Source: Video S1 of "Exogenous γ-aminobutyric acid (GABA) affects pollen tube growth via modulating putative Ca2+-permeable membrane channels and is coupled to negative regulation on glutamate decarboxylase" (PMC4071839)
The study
The authors grow tobacco (Nicotiana tabacum SR1) pollen in vitro and test how the signalling molecule GABA, and glutamate decarboxylase (GAD, the enzyme that makes GABA), act in pollen tube growth. They use 3-mercaptopropionic acid (3-MPA) as an inhibitor of GAD.

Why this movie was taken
It is one of a pair of time-lapse movies of vesicle trafficking, one in a normal tube without 3-MPA and one in a tube treated with 1.0 mM 3-MPA. From the file order this is most likely the untreated tube, but no label in the frames confirms it. A single panel shows the end part of one pollen tube, with the tip towards the top. Red is FM4-64, a dye the authors use to mark vesicles, which is taken up within 20 min. The related figure panel follows trafficking over 6 s, but the frame interval, total duration and scale of this file are not stated; there is no printed clock or scale bar.

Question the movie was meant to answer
How do FM4-64-stained vesicles move and distribute in the tip region of the pollen tube under this condition?

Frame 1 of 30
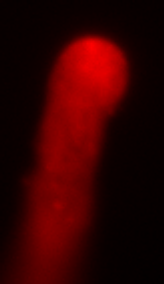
A tobacco pollen tube is a single cell that elongates only at its apex, where secretory vesicles fuse with the plasma membrane and deliver new membrane and wall pectin, while endocytosis retrieves the excess. In angiosperm pollen tubes generally, myosin carries organelles and vesicles forward along cortical actin cables, and the flow turns back through the centre near the tip, a "reverse fountain" that leaves a vesicle-rich clear zone beneath the apex. FM4-64 enters from the plasma membrane by endocytosis and spreads through this recycling pool; in tobacco it fills the vesicle-rich inverted cone within about 15 minutes (PMC5293803). The experiment asks whether trafficking depends on GAD, the calmodulin-regulated enzyme that makes GABA, by comparing tubes with and without 3-MPA; nothing in the frame says which of the two this tube is.

Here the dye is already internalised and the tube is polarised: FM4-64 is most concentrated in the apical dome, from the extreme apex back into the subapex and toward one flank, and falls off into the shank. The dense pool blends into a haze because individual vesicles are too small and crowded to resolve; the few distinct spots in the shank are probably larger endosomes or vesicle clusters. The dome is wider than the neck behind it and bulges to one side, with a notch behind the bulge, perhaps from an earlier change in growth direction or rate. One frame cannot show whether the tube is growing or its vesicles are moving.

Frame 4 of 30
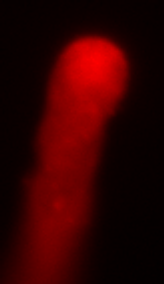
The apical vesicle pool is being rearranged while the cell's outline stays put. FM4-64 was strongest in a streak reaching the extreme apex and along one flank; over these frames that streak faded and the pool gathered into a rounder mass just behind the apex, near the middle of the dome. The shift builds steadily from frame to frame, so it is probably real vesicle movement rather than flicker. Vesicles turning back from the apex into the central return flow would produce it, but individual paths are unresolved, and a small focus change could contribute.

Behind the dome, the faint mottling changes in every frame, which suggests that cytoplasm carrying unstained organelles and labelled membranes is streaming past. The brightest shank spot hardly moves, so it is probably tethered or sits outside the moving lanes. The apex does not measurably advance, so the pool can be rearranged without visible tip extension; how long these frames lasted is unknown, so this does not yet show whether the tube is growing.

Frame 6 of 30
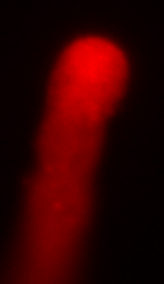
The vesicle pool is extending backwards out of the dome: FM4-64-labelled membrane now fills the subapex and tapers into the neck beside the notch, where two frames ago a dimmer gap separated the dome's mass from a faint patch. The gap begins to fill in one frame and is clearly brighter in the next, so the change builds in one direction. A rearward plume fits the central return flow suggested earlier, the "inverted cone" known from other angiosperm pollen tubes.

The apical mass does not dim as the subapex fills, however, and the shank just behind the cone becomes slightly darker. Vesicles carried forward and stalling at the base of the clear zone, where the actin fringe lies in other pollen tubes, could therefore contribute; without resolvable tracks the two cannot be separated.

The bright shank spot still holds its place, looking sharper perhaps through a slight shift in depth, and the apex has not measurably advanced.

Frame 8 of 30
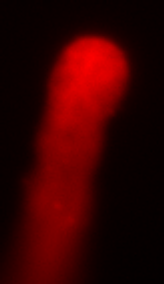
The rearward tail of the vesicle pool has swung across the tube. The FM4-64-labelled membrane that tapered into the neck beside the notch dims, while signal builds along the opposite flank of the subapex and reaches further back over two successive frames. In between, a dimmer wedge opens from behind at the base of the pool, probably cytoplasm carrying poorly stained organelles pushing into it.

The apical mass stays bright and now connects to the tail through an oblique band. This continuity fits vesicles leaving the dome rearwards, but forward delivery along that flank's cortex could look the same. Either way, the flow path wanders, so my earlier picture of a steady, central inverted cone was too tidy. A change in focal plane could contribute, though the outline is stable.

In the shank, the bright spot stays put and a second one nearby becomes clearer, probably another slow endosome or cluster coming into focus. The apex still does not measurably advance.

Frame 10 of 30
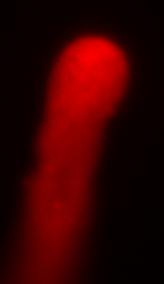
The vesicle pool is shifting back toward the apex while its tail slips rearwards into the neck. Over two successive frames the densest FM4-64 signal moves from mid-dome to just beneath the apical membrane, where it forms a cap tapering rearwards. Along the subapical flank opposite the notch, the tail first reaches further back into the neck, continuing its earlier retreat, then fades at its base while its far end lingers in the neck. The oblique band and the dimmer wedge even out, leaving a more uniform subapex.

A tail edge that keeps moving away from the apex favours rearward escape along this flank, although vesicles piling up from cortical delivery could also extend it backwards. Fresh vesicles arriving along the cortex and collecting under the apex, as in other angiosperm pollen tubes, could rebuild the cap. Direct forward movement from mid-dome or local endocytosis could also contribute, and none of these is resolved.

In the shank, the main spot persists but the second nearly disappears, so it may have moved out of focus rather than being stationary. The apex still does not measurably advance.

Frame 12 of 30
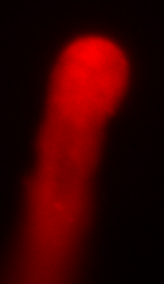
The vesicle pool's tail is swinging from the flank opposite the notch toward the middle and notch side of the tube, while the apical cap persists. A patch of FM4-64-labelled membrane first brightens in mid-dome behind the cap. The flank tail then withdraws from the neck as signal builds through the middle and notch side of the subapex and tapers back into the neck, ending against a darker shank core flanked by brighter margins.

Loss on one flank is matched by gain across the tube, so labelled membrane is probably being redirected within the subapex rather than released in a second wave from the cap. The whole tube also appears brighter in the last frame, shank included, which is a display change and not added membrane. Return flow settling onto the axis would give this pattern, as would cortical delivery shifting sides. The dark core probably holds poorly stained organelles excluded from the clear zone.

The main shank spot stays put and the second faintly reappears, consistent with drifting through focus. The apex shows no measurable advance.

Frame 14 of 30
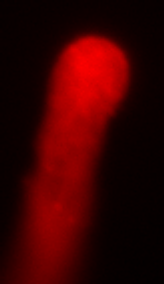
The pollen tube's vesicle pool is drawing back from the apical pole and spreading along the axis. FM4-64 is brightest as a cap in the first frame, with a midline tail reaching the base of the dome, then broadens into a central mass as the tissue just beneath the polar membrane dims. This fits rearward movement from the cap, and it shows that the pole is not being refilled as fast as it empties; a focus change could contribute.

Behind the tail, the neck brightens, mostly in the last frame, and the darker shank core shrinks to small dim patches near the flank opposite the notch. The cytoplasm there is probably being exchanged by streaming, with the patches perhaps marking unstained organelles or small vacuoles. My earlier dark core was therefore a passing parcel rather than a standing boundary. Vesicles arriving from either direction could fill the neck.

The second shank spot returns in nearly the same place, which favours a slow structure drifting through focus. The apex still does not measurably advance.

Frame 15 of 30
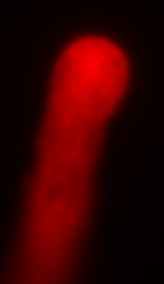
The vesicle pool is tightening into mid-dome, just behind the apex, while its rearward tail thins along the midline. FM4-64-labelled membrane dims modestly in the middle of the subapex and a fainter patch persists toward the flank opposite the notch. The whole tube looks dimmer in this frame, shank included, which is a display change, so the tail has lost less membrane than it seems. Vesicles may have left the tail in either direction or the focal plane. The core brightens slightly as the tail thins, so some membrane could have moved forward into it, but a single step could include flicker or a focus change.

In the shank, one of the dim patches fills in while the one nearer the main spot persists, so the cytoplasm is probably still being exchanged unevenly. Both shank spots hold their places. The apex does not measurably advance.

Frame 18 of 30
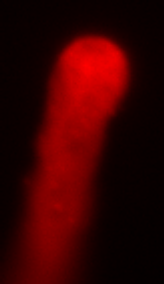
The vesicle pool is withdrawing from the apical pole and spreading across the dome's shoulders. FM4-64-labelled membrane first tightens into a mid-dome mass as the subapex dims. Over the next two frames a dimmer zone opens beneath the polar membrane, while the mass broadens into a band reaching both shoulders, fuller on the notch side. That flank's subapex refills, whereas the opposite one stays dim.

This shoulder-weighted pattern fits cortical delivery to a ring around the pole, which some studies of other pollen tubes favour as the main exocytic site. Rearward displacement of the polar vesicles, or a focus change, could also produce it. Fusion alone explains the dim zone less easily, since it passes the dye into the plasma membrane. The apical cap is therefore transient, and the tail has now favoured each flank in turn.

A new dim patch appears in the neck, probably streaming organelles. Both shank spots remain in place, and the apex shows no measurable advance.

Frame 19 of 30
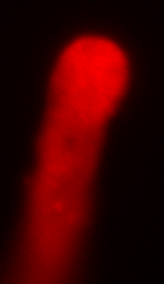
The vesicle pool spreads out of its mid-dome core, partly refilling the apical pole and extending rearwards along the notch-side subapex. The whole tube looks brighter, shank and surrounding haze included, which is a display change; relative to the shank, FM4-64 falls by about 6% in mid-dome while rising by about 4% at the pole and 7% on the notch side of the subapex. The opposite flank of the subapex becomes dimmer, leaving a broad mass that runs obliquely from the apex to the notch.

Loss from the core with gain on both sides of it fits vesicles dispersing forwards and backwards from mid-dome at once. Separate forward delivery and rearward return, or vesicles moving through the focal plane, could look the same in a single step. The polar gap was brief, so the shoulder-weighted pattern I noted was a passing state and gives little support to a fixed exocytic ring.

In the neck, the dim patch is more compact and lies slightly forward and toward the opposite flank, probably an unstained organelle group being carried along, though it could be a different one. The main shank spot stays put, the second fades, and the apex does not measurably advance.

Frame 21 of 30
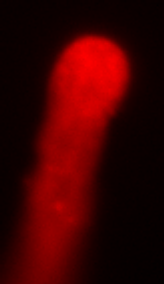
The vesicle pool stays broad and flat, and a weaker subapical remnant separates from the apical mass. FM4-64 first dims slightly at the rear of mid-dome. One frame later labelled membrane is spread from just beneath the apex into mid-dome, a modest dimmer zone lies behind it, and a patch persists beside the notch. The notch-weighted tail loses some of its asymmetry, chiefly because the notch side declines; the opposite flank gains little. Vesicles may be leaving the notch-side tail by dispersing or passing out of focus. The apical pole meanwhile keeps filling, so the tail again changes without the pool emptying.

In the neck, the dim patch slips slightly rearwards, blurs and then nearly vanishes, so the forward transport I suggested for it was not sustained; an unstained organelle group probably dispersed or left the focal plane. Both shank spots sharpen together near their old places, so some focus change is likely. The apex does not measurably advance.

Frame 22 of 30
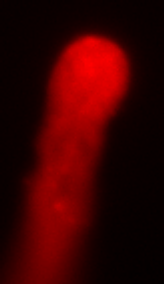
The vesicle pool is condensing again in the dome's core and refilling the apical pole. FM4-64 becomes densest in mid-dome just behind the apex, a bright strip appears beneath the polar membrane, and the shoulder opposite the notch dims slightly. The patch beside the notch rejoins the core through a graded tail, filling part of the dimmer zone that had separated them. The subapex as a whole keeps its labelled membrane: the tube looks dimmer all over, shank included, which is a display change. Vesicles could have gathered inward from the shoulder and rear of the dome, or come into focus in the core; a single step cannot tell these apart.

Behind the pool, the neck becomes patchier, with two dim areas near its front, close to where the earlier patch vanished, and a third that darkens just ahead of the main shank spot. These are probably streaming, poorly stained organelles. The second spot blurs, the main one stays put, and the apex does not measurably advance.

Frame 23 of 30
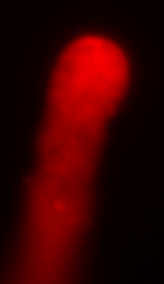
The vesicle pool is reloading beneath the apical membrane while its rear edge tilts away from the notch. FM4-64-labelled membrane now runs as a dense mass from the pole through mid-dome, with a lobe reaching back toward the flank opposite the notch. The patch beside the notch dims, so the slope joining it to the core was only a passing link. Vesicles may have shifted across the rear of the dome, but local loss on one side and cortical delivery on the other, or a change in focal plane, would look the same.

A small dim patch sharpens at the shoulder opposite the notch, perhaps a poorly stained organelle inside the vesicle-rich zone, though one frame cannot establish that.

In the neck, the dim area on the notch side moves forward by about a tenth of the tube's width, which fits organelles carried toward the apex in a cortical lane, while the one ahead of the main shank spot softens. Both shank spots stay put, and the apex does not measurably advance.

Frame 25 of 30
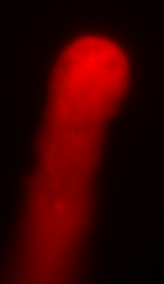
The vesicle pool is leaving the apical pole again and stretching into an oblique band across the dome. FM4-64-labelled membrane first rounds up in mid-dome, with the flank opposite the notch dimmer. One frame later a dimmer zone lies beneath the polar membrane, and the band runs from the notch-side shoulder through mid-dome toward the opposite flank, where a weaker tail reaches the rear of the subapex.

This polar dimming is shallower than the shoulder-weighted one and the band is now tilted, so the pole empties to different degrees rather than in one stereotyped way. Delivery along the notch-side cortex with return across the dome would produce it, as could wholesale displacement of the pool or a focus change.

In the neck, the dim patch on the notch side darkens and moves forward again, to just behind the notch, then widens into a dim band across the front of the neck. This is the clearest sign of forward transport so far: a probable organelle group advances over successive frames, then slows and spreads at the base of the vesicle-rich zone, where larger organelles stop and reverse near the actin fringe in other pollen tubes (PMC6321563). The dim patch at the shoulder opposite the notch blurs away and another appears on the notch-side flank, so a lasting organelle there looks less likely. The main shank spot stays put, and the apex does not measurably advance.

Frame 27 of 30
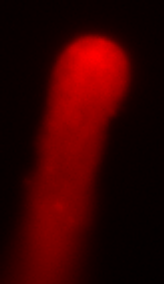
The vesicle pool is moving back to the apical pole while its rear portion detaches along the flank opposite the notch. The oblique band of FM4-64-labelled membrane first condenses toward the apex and leaves a separate patch on that flank. One frame later the densest signal lies just beneath the polar membrane and a fainter patch sits farther back in the subapex, while the notch-side subapex has dimmed.

If the two patches are the same vesicle cluster, part of the pool is travelling rearwards as the rest gathers at the tip. This would fit simultaneous delivery and return, but the patch could instead be new or have come into focus. The route also runs along a flank, again not the central cone. The polar dim zone has closed within two frames, so this dimming too was brief, as expected for a pool that is repeatedly redistributed.

The dim front of the neck evens out, consistent with continued streaming. The main shank spot stays put, the second blurs, and the apex does not measurably advance.

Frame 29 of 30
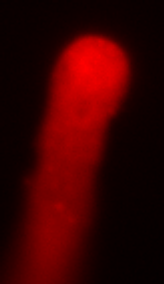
The vesicle pool is sinking from the pole into mid-dome again and then flattening. The densest FM4-64 signal first moves back from beneath the polar membrane. In the last frame the core loses its sharp peak, the pole dims further, and labelled membrane spreads evenly across the middle of the dome, with its weak maximum toward the flank opposite the notch. The tube also looks brighter all over, shank included, which is a display change, so the subapex has not filled generally; only its notch side gains a little. This withdrawal is about as deep as the last polar dimming, so the pole is again being emptied faster than it is resupplied, unless focus has changed.

The separate patch on the flank opposite the notch loses its outline and cannot be followed, so its travel as a lasting cluster remains unproven.

Level with the notch, a rounded dim patch emerges from a vague darker area and persists for two frames, shifting slightly away from the notch. It is probably a small vacuole or unstained organelle group inside the vesicle-rich region, so exclusion of larger bodies is incomplete at the rear of that region. It could be the body that advanced up this side of the neck a few frames ago, though the link between them is faint.

The second shank spot sharpens beside the unmoved main one. The apex does not measurably advance.

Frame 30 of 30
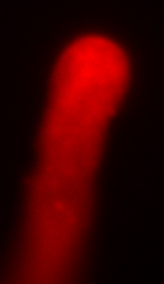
The vesicle pool sends a new tail obliquely rearwards while the apical pole stays relatively dim. FM4-64-labelled membrane forms a continuous band through mid-dome to the subapical flank opposite the notch, while the rear of the dome on the notch side dims slightly. The band joins the dome's core and the shoulder margin on its own side dims, which slightly favours rearward escape from the core over delivery along that cortex. The core does not fade as the tail fills, however, so fresh supply or a focus change must also contribute.

The rounded dim patch gives way to vague mottling, so the small vacuole or organelle group I suggested has moved, left focus, or was never a discrete body. Both shank spots hold their places.

Over the whole movie, the pool remains apical while its cap and tail repeatedly re-form along shifting routes. The apex stays in place to within about a fiftieth of the tube's width, so the tube is arrested or growing very slowly on this time scale, and trafficking continues without visible extension. Secretion and any role of GAD remain untested.

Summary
A pollen tube grows by fusing secretory vesicles at its apex and recovering excess membrane by endocytosis. In other angiosperm pollen tubes, actin and myosin carry vesicles forward along the cortex and a central flow returns them. In this tube, FM4-64-labelled membrane stays concentrated in the apical dome throughout, but its arrangement keeps changing. The pool moved behind the apex by frame 4, then spread back along the flank opposite the notch, its rear edge retreating by nearly half a tube width between frames 5 and 9 as a new apical cap formed by frame 10. The tail swung to the midline in frames 11-13, and the pole then dimmed, most deeply in frame 18. The dense core dispersed in frames 19-21, reloaded the pole by frame 23, and withdrew again in frames 25 and 29, with a refill between them. Frame 30 ends with a tail along the flank opposite the notch. In the neck, a dim body, probably unstained organelles, advanced on the notch side in frames 22-25, while the main shank spot barely moved. The apex did not measurably advance. The frames carry no clock, and display brightness is reset in each frame, so neither seconds nor whole-tube brightening can be read from them.

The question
The movie answers the question partly. Distribution is clear: labelled membrane is enriched in the dome and declines into the shank in every frame. Movement is shown as redistribution of the pool, best in frames 4-10, 17-19 and 25-27. The tail shifts between flanks, so the tube did not hold a steady central inverted cone. Single vesicles are unresolved, so delivery, return and focus changes cannot be fully separated, and exocytosis and endocytosis are not directly seen.

The companion movie from the same study looks different. Over the same number of frames its tube extends by about 0.4 of its own width, and it keeps a compact cap with an intermittent tail running back along the tube's core, the pattern expected of a growing tube. Here the apex shifts by less than a fiftieth of a width, and the pool is broader: signal one width behind the tip is about 85% of the apical level, against about 64% in the companion. This tube could therefore be the 3-MPA-treated one rather than the untreated one. With one tube each, no labels and unknown frame intervals, that is a guess, and no effect of 3-MPA can be concluded.

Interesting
First, the tail repeatedly changes flank (frames 8, 19, 26, 30). Actin guiding the return flow may be remodelling or poorly organised. The changing pattern is fairly certain, but its cause is not. Fast confocal imaging of FM4-64 with an actin marker, with and without low-dose latrunculin B, would test this.

Second, trafficking continues without visible growth, in a dome that is swollen relative to its neck and notched on one side. Vesicle supply may be uncoupled from tip extension in a slowed or arrested tube. The lack of advance is firm for these frames; the history of the swelling is a guess. Longer imaging of tip position at a known frame rate, with pectin staining, a viability dye and several tubes with and without 3-MPA, would test it.

Third, the main shank spot stays in place while surrounding cytoplasm changes; a second spot beside it fades and sharpens in place. They could be tethered endosomes, or membrane trapped at the plasma membrane or wall. I am confident about their positions, but not their identity. Endosome markers, z-stacks and photobleaching would help.

